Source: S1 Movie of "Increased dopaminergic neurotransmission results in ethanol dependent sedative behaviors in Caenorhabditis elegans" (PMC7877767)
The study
The authors place adult Caenorhabditis elegans on agar plates containing ethanol, film how they crawl, and compare wild-type worms with mutants in dopamine signalling and related genes. From such movies they score the number and the amplitude of body bends, separately for the front and rear halves of the body.

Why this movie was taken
It shows the wild-type (N2) reference animal. A well-fed adult carrying a few eggs was moved to an unseeded plate (no food) spread with 400 mM ethanol and filmed at about 120 min of exposure. Single panel, transmitted light, no fluorescent marker: the worm appears dark on a pale agar background. The methods state recording at 10 frames per second for 1 min; the file has 610 frames but only about 205 are distinct, so the real interval between distinct frames is uncertain. No clock or scale bar is visible in the frames seen; neither head nor tail is labelled.

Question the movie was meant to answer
How does a wild-type worm move, and what posture do the two halves of its body take, after 120 min on ethanol?

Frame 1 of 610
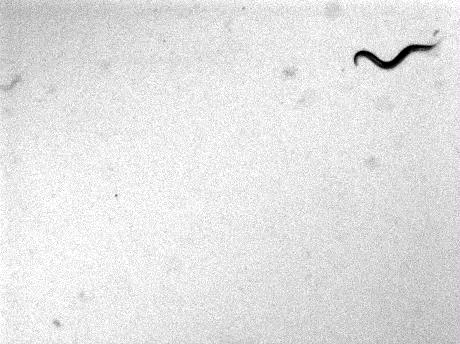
A crawling adult *C. elegans* moves by passing dorsoventral bends along its body. Cholinergic motor neurons contract the body-wall muscle on one side while GABAergic neurons relax the opposite side, and stretch-sensitive feedback between neighbouring segments helps carry each bend from head to tail during forward crawling. Cuticle and internal pressure provide the elastic restoring force, and agar friction turns the wave into thrust. Dopamine from a few mechanosensory neurons tunes this rhythm; in other work it slows worms on food and shapes bending and gait transitions. Ethanol reaches the whole circuit, and one known target is the BK potassium channel SLO-1, whose activation lowers excitability and transmitter release. The experiment asks how the front and rear halves bend after two hours of exposure, when known acute tolerance may have restored some movement.

At this moment the wild-type worm is neither limp nor straight: its muscles hold alternating bends, with a tight hook at one end, a deep bend at mid-body and a shallower curve toward the other end. That straighter end thins to a fine point, so it is probably the tail, which would make the front half the more strongly bent. One posture cannot show whether these bends are propagating or merely held.

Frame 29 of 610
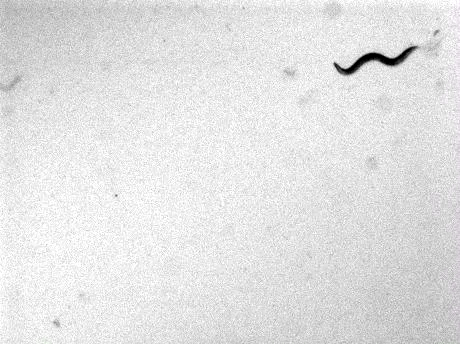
The wild-type worm is crawling forward: its motor circuit still makes bends at the head and passes them tailward after two hours on ethanol. The hooked end leads, which supports the earlier guess that the fine-pointed end is the tail. The nose tip crosses over first while the neck still curves the old way; the neck follows, and head muscles then contract into a hook on the opposite side, so the head completes roughly half a swing and the new bend starts at the nose. The two older bends slip back only a little on the agar while the body advances about a fifth of its length through them, so they travel along the body rather than being held.

In other work, head motor neurons such as SMD and RMD shape these swings and B-type cholinergic motor neurons carry the wave back, probably what operates here. The mid-body bend becomes shallower as it moves into the rear half, perhaps from weaker posterior drive or normal damping toward the tail. Each image is held for three file frames, so this half swing took about one second if images were recorded ten per second, and about three only if the file itself runs at ten frames per second.

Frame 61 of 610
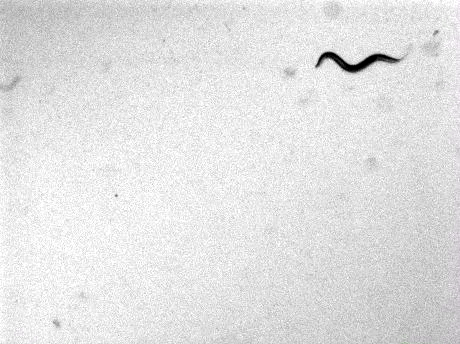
The motor circuit completes another half-cycle with no reversal, so the rhythm generator at the head and the posterior relay both still work on ethanol. The head muscles first sweep the nose outward on the side it already pointed to, deepening the bend behind it while the nose gains little ground. They then contract on the opposite side and curl the nose over into a fresh hook. The worm advances about a fifth of its length as the two older bends slip back only slightly, so the agar still resists sideways slip and the muscle wave yields thrust.

The front-made bend stays deep as it nears mid-body, but the older one flattens in the rear and the tail bend has run out, leaving the tail almost straight. Repetition of this gradient makes a one-off posture less likely; weaker posterior drive, poorer stretch coupling or normal tapering all remain possible without an untreated worm. This half-cycle takes about as long as the last, so the rhythm is regular, whatever the true interval between images.

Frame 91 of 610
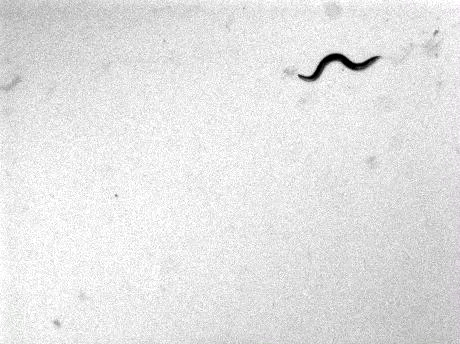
The rhythm generator starts a third half-cycle, again without a reversal, and this swing mirrors the one before, so head muscles on both sides are recruited in turn after two hours on ethanol. For the first half of the interval the head keeps bending toward the side it already faced, and the nose swings sideways with almost no forward gain while the tail is drawn forward. Then the opposite muscle takes over, curls the nose the other way and carries it onward. The tail follows a faint track, probably a groove in the agar that limits sideways slip.

The same bend can now be followed along the body: it was deep at mid-body and is shallower in the rear half, while the front bend has grown broad and deep and the last bend has run out at the tail. Shallowing during transmission fits damping or weak posterior drive; only an untreated worm could say whether ethanol adds to it. A full cycle spans about 21 distinct images: about two seconds at ten images per second, ordinary for wild-type crawling (main mode near 0.47 Hz, PMC7986531), or about six if the file runs at ten frames per second.

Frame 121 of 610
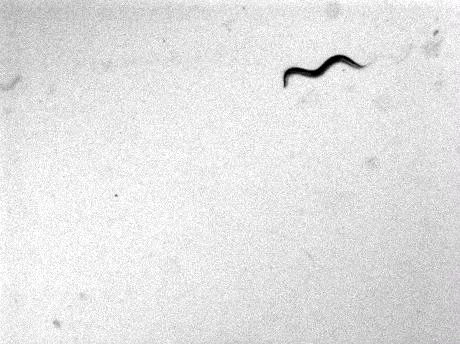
The motor circuit makes a fourth half-cycle on schedule, again without reversal, so rhythm and direction are holding after two hours on ethanol. Head muscles first swing the nose sideways, carry it forward, then contract on the opposite side and fold it into a sharp hook. The tail advances throughout, even while the nose gains no ground. Thrust therefore probably comes from the muscle wave along the trunk, with the head mainly setting the path. The tail now lies close to where the rear bend was, so each segment roughly follows the one ahead, with slight slip.

The broad, deep bend has passed into the rear half and kept most of its depth, while the bend formed behind the head has opened as it nears mid-body. This weakens the earlier idea of consistent rearward flattening: posterior muscle can hold a strong bend. Unequal dorsal and ventral drive, or ordinary cycle-to-cycle variation, could also explain the earlier gradient.

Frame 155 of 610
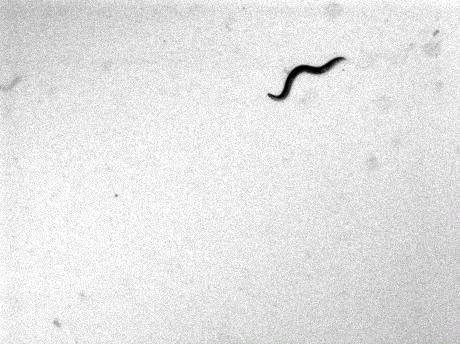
The head circuit makes a fifth half-cycle with no reversal, holding one side contracted until the nose curls partly back toward the body. It then flips quickly: the opposite head muscle takes over, the nose swings outward and is carried on as a new bend forms behind it. Probably the long contraction lets more of the front body join the bend, since it is broad and deep as it reaches mid-body. The deeper swing also turns the front half onto a new heading.

The tail advances by about a fifth of a body length. Its tip curls distinctly as the previous deep bend passes out, so the wave can drive muscle nearly to the end of the body. The following bend, already opening near mid-body, stays shallow in the rear. Rear bend depth therefore varies with the bend that arrives, consistent with posterior muscle relaying front-made curvature. Unequal dorsal and ventral drive also fits this alternation.

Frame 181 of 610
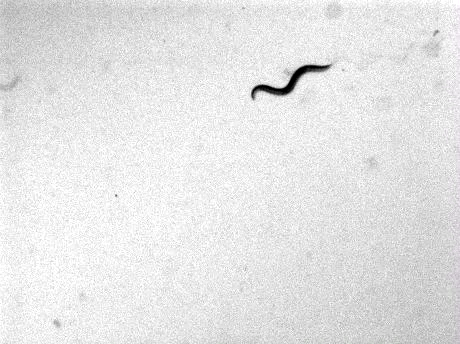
The head circuit makes a sixth half-cycle with no reversal, again as a slow bend followed by a quick switch. Muscle on one side keeps curling the nose backward for the first third, with little gain in ground. The nose then swings out and forward within a few frames, and the opposite muscle steadily draws it into a hook. Proprioceptive models of worm crawling predict this pattern: curvature builds until stretch feedback flips the drive. That is a plausible reading here, though agar resistance could also shape the timing.

The tail keeps edging forward throughout, so trunk thrust continues while the nose only turns. The broad bend enters the rear half somewhat more open but still well curved, while the shallow bend ahead of it runs out and leaves the tail nearly straight. The newest bend, on the same side as that shallow one, is also opening as it nears mid-body. This strengthens the case for unequal drive on the two sides, although which is dorsal cannot be told.

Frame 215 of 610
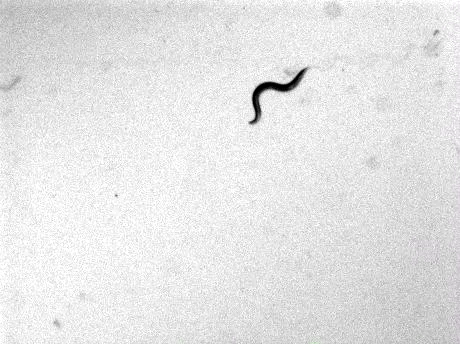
The head circuit makes a seventh half-cycle with no reversal, and the side that has bent deeper at mid-body takes its turn again. Head muscles keep that side contracted for about two-thirds of the interval while the nose moves on, so the small hook grows into a deep, broad bend. The drive then switches, and the opposite muscle folds the nose into a sharp hook within a few frames. The front half now points almost at a right angle to the trunk behind it.

The tail advances by about a quarter of a body length. The broad bend ahead of it curls the tail tip as it runs out, as before. The next bend, from the weaker side, is shallow as it crosses mid-body but is clearly curved again once it lies in the rear half. So far the stronger side's bends have been about a third deeper at mid-body, yet the two sides are about equal farther back. Local motor neurons or stretch feedback in the rear probably restore some depth. Unequal dorsal and ventral drive near mid-body would also explain the repeated turning to one side, although deliberate steering by biased head swings, known in other work, could do both.

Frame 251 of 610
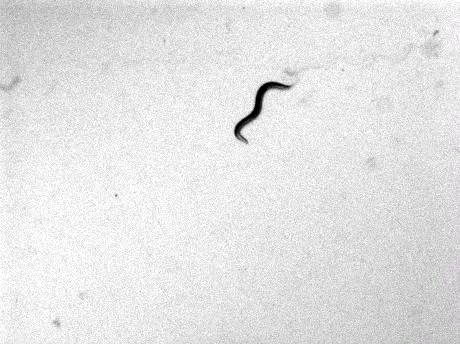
The head circuit makes an eighth half-cycle with no reversal, so the alternating rhythm still holds. Muscle on the weaker side first stays contracted as the nose extends, which turns the small hook into a nearly right-angled bend behind it. Within a few frames the drive then switches, and the stronger-side muscle curls the nose steadily back into a hook.

The weaker-side bend therefore starts sharp and opens only as it moves back toward mid-body. This refines the unequal-drive idea: the head can bend well both ways, and the asymmetry develops as the bend passes into the trunk, probably through weaker trunk drive or feedback on that side, though steering remains possible. The stronger-side bend keeps much of its curve in the rear half, while the shallow one ahead of it runs out at the tail. The tail advances about a quarter of a body length, so both halves still share in thrust.

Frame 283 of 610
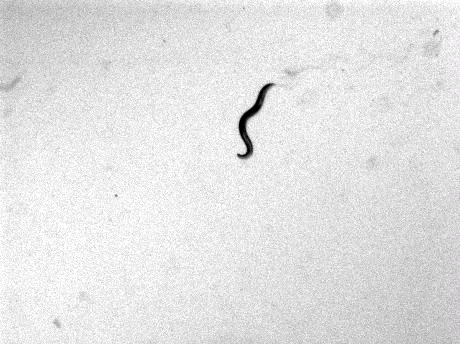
The head circuit makes a ninth half-cycle with no reversal. For about the first third of the interval, stronger-side muscle stays contracted while the nose swings mostly sideways, widening the hook. The opposite muscle then turns the nose and draws it progressively into a sharp hook on the weaker side.

The trunk keeps advancing while the head bend is held, so thrust again does not depend on the nose gaining ground. The whole body then eases to about two-thirds of its average pace as the new hook tightens, but it never stops. The wave along the trunk may travel a little more slowly while the head is strongly bent, although one cycle cannot establish that.

The stronger-side bend reaches mid-body still curved. The weaker-side bend ahead of it flattens further in the rear half, while the older stronger-side bend keeps the tail tip curled as it runs out. Both sides again bend sharply at the head, so the difference still seems to arise in the trunk, through unequal drive, feedback or steering, and without an untreated worm it cannot be assigned to ethanol.

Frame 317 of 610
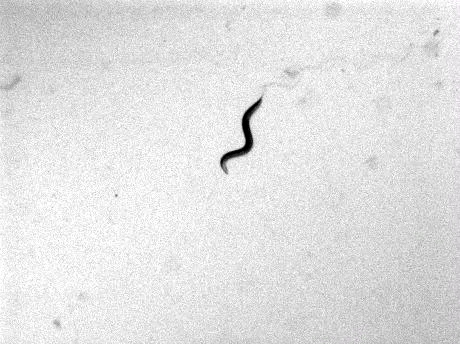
The head circuit makes a tenth half-cycle with no reversal, handing control back to the stronger-bending side. The nose first extends outward from the weaker-side hook. Its tip then turns across while the neck still holds the old curve, and the opposite muscle curls the head down into a new hook. Drive therefore seems to change sides at the nose first and in the neck later, so two opposite curvatures briefly share the front end, as expected if each new bend starts at the nose and travels back.

The trunk keeps moving throughout and gains pace slightly as the new hook forms, so the tail advances steadily by about a fifth of a body length. Head switching therefore need not interrupt the trunk wave.

The weaker-side bend stays close to a right angle as it moves behind the head. It is now deeper than the stronger-side bend entering the rear, so depth does not depend on side alone. The flattened bend farther back runs out, leaving the tail nearly straight. Whether this sharp bend survives the rear half will test the proposed trunk asymmetry.

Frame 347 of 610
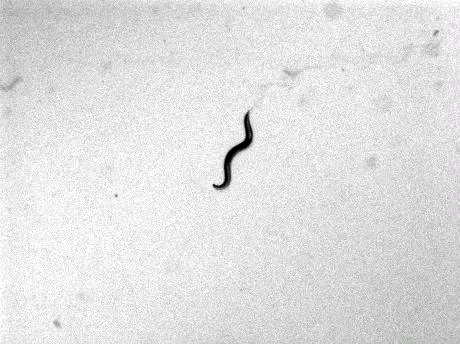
The head circuit makes an eleventh half-cycle with no reversal. The nose first extends toward the side it already faced and opens the hook behind it. The opposite head muscle then bends it across, tip first, and finally curls it into a tight hook. The leading end looks paler than the trunk, as expected where the pharynx replaces the opaque, granule-rich gut, which supports calling it the head.

The right-angled bend enters the rear half somewhat opened but still clearly curved. The bend formed at the following hook has flattened even more by the time it nears mid-body. The side I called stronger is now the shallower one, so a fixed dorsal-ventral imbalance is less likely; cycle-to-cycle variation or steering fits better. Posterior muscle can therefore hold bends on both sides.

The tail again gains about a fifth of a body length, steadily, so the trunk wave keeps supplying thrust while the head changes sides.

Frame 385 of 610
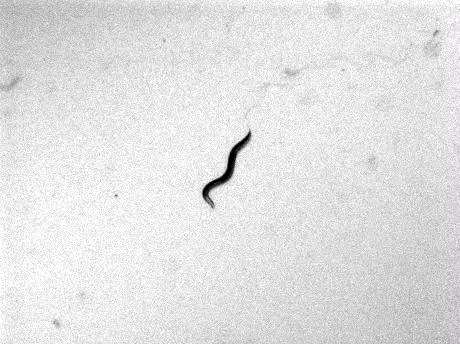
The head circuit makes a twelfth half-cycle with no reversal, so forward crawling and left-right alternation remain intact. The nose tip turns slightly across early, but then straightens and extends while the neck keeps its curve. Only afterwards does the opposite muscle curl the head over within a few frames, and the new hook opens to about a right angle as the nose pushes on. The early tip movement may be a small foraging movement or a hesitant start to the switch; the movie cannot show the neurons.

The tail advances evenly by about a fifth of a body length, but over a longer half-cycle, so the worm is crawling about a fifth more slowly than before. The formerly right-angled bend stays clearly curved until it runs out and leaves the tail tip curled, so posterior muscle on that side can carry a bend almost to the end. The next bend is only moderate as it enters the rear half, and the one formed at the last hook keeps its curve as it nears mid-body. This supports variable wave depth over a fixed rear or one-sided weakness.

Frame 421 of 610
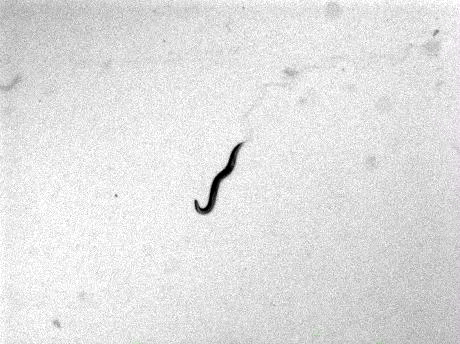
The head circuit makes a thirteenth half-cycle with no reversal, and the whole worm slows markedly. The nose first extends a little further. Its tip then folds to the opposite side while the neck behind it is still curved the old way, and over the rest of the interval the fold grows into a deep U. The tip muscles thus change sides first and the neck follows, as in earlier swings.

The bend that was near a right angle behind the head flattens markedly as it nears mid-body, and both trunk bends are now shallow. Curvature on the other side reaches the tail tip, so the wave still runs to the end. The tail gains only about an eighth of a body length, and for a short time the body moves at less than half its usual pace. It slips sideways no faster than before, so lost grip is an unlikely cause; more probably the bending wave itself travels more slowly, as if the trunk drive weakened or waited while the head bend grew. The pace recovers at the end of the interval.

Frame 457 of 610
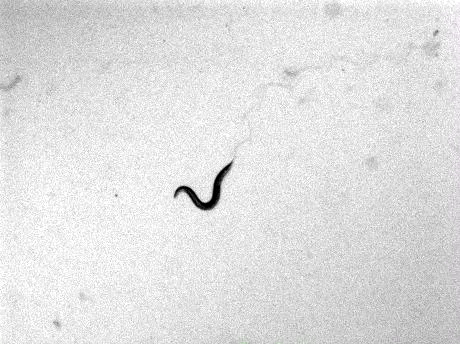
The head circuit makes a fourteenth half-cycle with no reversal, but only after a false start. The nose first opens outward while the neck stays bent, then muscle on the same side curls it back into a broader, deeper U. Only in the last third does the nose swing across and curl into a small hook on the opposite side. The tip can therefore move without flipping the neck, probably a foraging-like head movement (driven by RMD and other head neurons in other work) laid over the slower crawling rhythm, or an incomplete switch.

The renewed contraction recruits more of the front body, so the bend is deep and broad as it moves back, as after the long-held head bend earlier. The rear half carries only a shallow curve, and the tail straightens. The whole body slows to about half its usual pace while the head curls back, then speeds up once the nose crosses, and the tail gains a little over a fifth of a body length. Trunk progress and the head switch thus seem linked here: the wave slows while the switch is delayed. That speed-up with the rear still shallow also suggests shallow rear bends do not by themselves limit thrust.

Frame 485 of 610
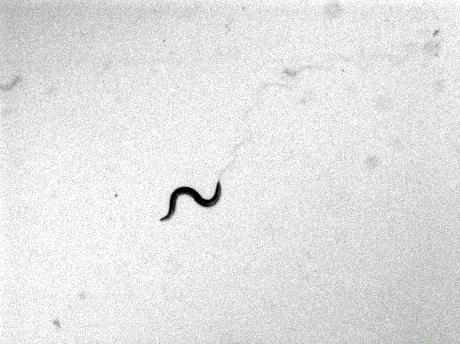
The head circuit makes a fifteenth half-cycle with no reversal, this time without a false start, and the worm crawls at its fastest so far. Muscle on the hooked side stays contracted while the nose pushes on, so the small hook grows into a broad bend behind the head. In the last third the nose tip folds to the opposite side while the neck keeps its old curve, again tip first, probably because head motor neurons reverse before the neck follows.

The deep U made by the renewed contraction enters the rear half and stays deep, drawing the formerly straight tail into its curve and swinging the body back toward its earlier heading. The bend barely slips on the agar while the tail gains about a quarter of a body length through it. The pace is about 40% above average from early on, with sideways slip small for the ground covered. Posterior muscle therefore relays a strong bend when the front supplies one, which again argues against a fixed rear weakness on ethanol.

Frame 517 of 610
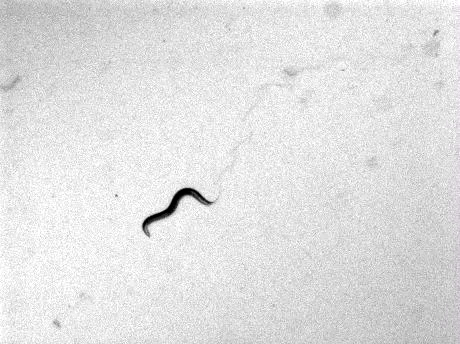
The head circuit makes a sixteenth half-cycle with no reversal, and this time it switches sides early. The fold at the nose tip first spreads into the neck, making a clear bend as the nose swings outward and straightens. By mid-interval the tip has already turned the other way, and the fold then deepens into a hook while the bend behind it still curves the old way. The nose-to-neck order again holds, so it looks like a regular feature of this worm's head swings.

That briefly held neck bend has flattened markedly by the time it moves back toward mid-body. Deep trunk bends earlier followed long-held or renewed head contraction, so the duration of head drive probably helps set how much of the wave's depth survives.

The deep rear U runs out almost to the tail, leaving only its slender tip curled as it advances by about a fifth of a body length. The broad bend behind the head drive of the last cycle does not fade: it enters the rear half as curved as it was near mid-body, or slightly more, so posterior relay is strong on ethanol.

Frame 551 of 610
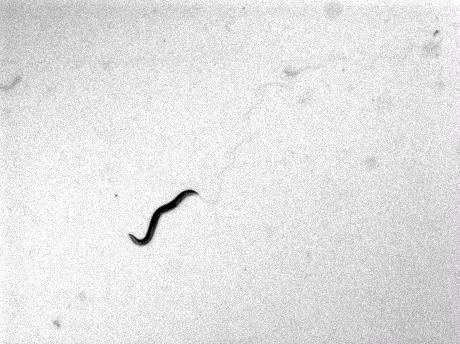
The head circuit makes a seventeenth half-cycle with no reversal, and the switch again starts at the tip. The nose first pushes forward and opens its hook. Its tip then turns slightly to the opposite side while the neck keeps its old curve. That small turn holds as the nose extends further, then deepens within a few frames into a sharp hook and grows into a U. The head probably reverses weakly at first and recruits neck muscle only later.

The bend left by the opened hook has flattened as it nears mid-body. Its drive at the head ended early, so this fits the idea that brief head contraction leaves a shallow trunk wave. The earlier weak bend has almost vanished in the rear half, so the trunk is nearly straight between the head hook and the tail.

The older, broad bend reaches the tail and curves it, so posterior relay persists on ethanol. The tail advances steadily by about a fifth of a body length, showing again that shallow trunk bends can still yield thrust.

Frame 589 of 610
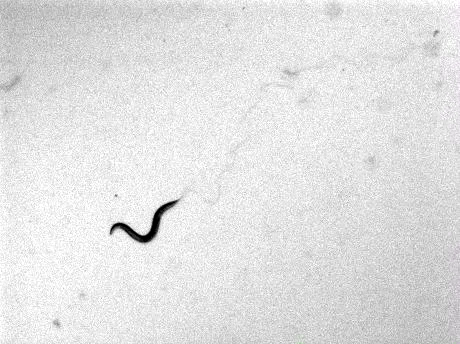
The head circuit makes an eighteenth half-cycle with no reversal, but repeats the earlier false start. The nose opens outward and its tip begins to turn, then muscle on the original side pulls it back and widens the hook into a deep U. Later the nose swings across within a few frames and curls into the opposite hook. This second aborted switch suggests that the tip can reverse without committing the neck.

The renewed contraction again leaves a deep bend, now nearing mid-body at about a right angle. The bend ahead of it, which I expected to fade after brief head drive, instead keeps its curve or deepens slightly in the rear half. Head drive therefore does not fix trunk depth alone; local motor neurons or stretch coupling probably adjust it.

The old tail bend runs out, and the tail advances by about a fifth of a body length, but not evenly. The whole body slows to about half its usual pace while the aborted switch is pulled back, then speeds up as the nose finally crosses, just as at the first false start. A shared signal to head and trunk, or the trunk waiting on the head's bend, could link the two. Both halves still bend and crawl forward on ethanol, with depth varying between cycles.

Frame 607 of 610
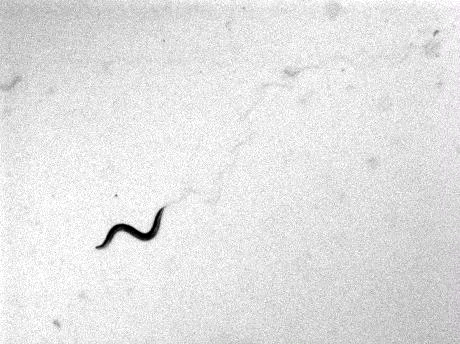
The head circuit begins a nineteenth half-cycle with no reversal, again tip first. Muscle on the hooked side stays active for most of the interval, so the small hook grows into a broad bend as the nose pushes on. The nose tip then flips outward between consecutive distinct frames while the neck keeps its old curve, and the straightened front has only started the new bend by the end.

The deep bend left by the renewed contraction enters the rear half at close to a right angle. It barely slips on the agar while the tail advances about a sixth of a body length, at about 40% above the average pace, so posterior muscle still relays strong curvature into thrust, as after the first false start. The bend ahead of it runs out, leaving the tail almost straight.

After two hours on ethanol, this wild-type worm sustains forward crawling with both halves bending. Nineteen half-cycles would be ordinary off-food crawling if the 200 or so images were taken at ten per second, and slow only if they span a full minute; the movie alone cannot decide, and blaming ethanol for either needs an untreated worm.

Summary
An adult *C. elegans* crawls by bending its head from side to side and passing each bend tailward through alternating contraction of body-wall muscle, while agar limits sideways slip. After two hours on ethanol this wild-type worm did so throughout the movie (frames 1–607), with no reversal and no full stop. Its head made eighteen half-cycles and began a nineteenth, about 21 distinct images per full cycle. The tail travelled about four body lengths along a wavy track (about three in a straight line). The heading turned by nearly 60° between about frames 130 and 300, then swung most of the way back by about frame 497.

Each new bend began at the nose tip and reached the neck a few images later, from the first swings on. Two switches were aborted (before frames 457 and 589); at both the whole body slowed to about half its pace, then sped up. The slowest stretch was near frame 397, the fastest around frames 457–485 and 589–607. The early picture of consistent rear flattening, and a later one of a fixed one-sided weakness, both failed.

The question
The wild-type worm moves by sustained forward undulation, with both halves bending and relaying the wave. The front carries hooks and deep U-shaped bends (frames 317 and 457). Bending is strongest just behind the nose, about half as strong from mid-body back, and rises again toward the tail tip; overall the rear half's curvature is about three-quarters of the front's. The rear ranges from nearly straight (frame 551) to strongly curved (frame 485), so it is often shallower but not stiff.

Rate is uncertain. Each image is repeated three times, as when ten-per-second footage is written at thirty; the movie would then last about 20 s and the worm would beat at about 0.46 Hz. If it lasts a minute, the rate is about 0.15 Hz. Wild-type crawling on agar shows a main mode near 0.47 Hz and a slower one near 0.17 Hz (PMC7986531). The paper's wild-type worm given dopamine without ethanol (S7 Movie), whose file is built the same way, beats at the same rate per frame, with front and rear equally curved. The *dop-2* worm on ethanol (S2 Movie) is far straighter and barely advances. No plain untreated worm was checked and these are single animals, so what ethanol changed remains open.

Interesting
1. Twice the nose began to cross, then the head bent back the original way, and the whole body slowed (near frames 437 and 563). Head foraging movements laid over crawling, or an incomplete switch that also holds up the trunk wave, could explain this. Confidence: high that it occurs, low on cause. Test: high-magnification calcium imaging of head muscle and B-type motor neurons, with RMD or SMD silenced.

2. The longer the head stayed bent to one side, the deeper that bend was at mid-body (rank correlation about 0.8 over 17 bends), though the briefly driven bend followed to frame 589 regained depth in the rear. Head drive may set depth, with local feedback adjusting it; SMD and RME neurons are known to set head-bend amplitude (PMC4854516). Confidence: moderate for the link in this worm, low on cause. Test: track curvature in many worms and optogenetically vary head contraction time.

3. No reversal occurred without food, although recently food-deprived worms commonly reverse in other work. Ethanol, time off food, or chance in a recording of perhaps only 20 s could explain this. Confidence: high for absence here, low for meaning. Test: count reversals with and without ethanol, matched for time off food, and image AVA.

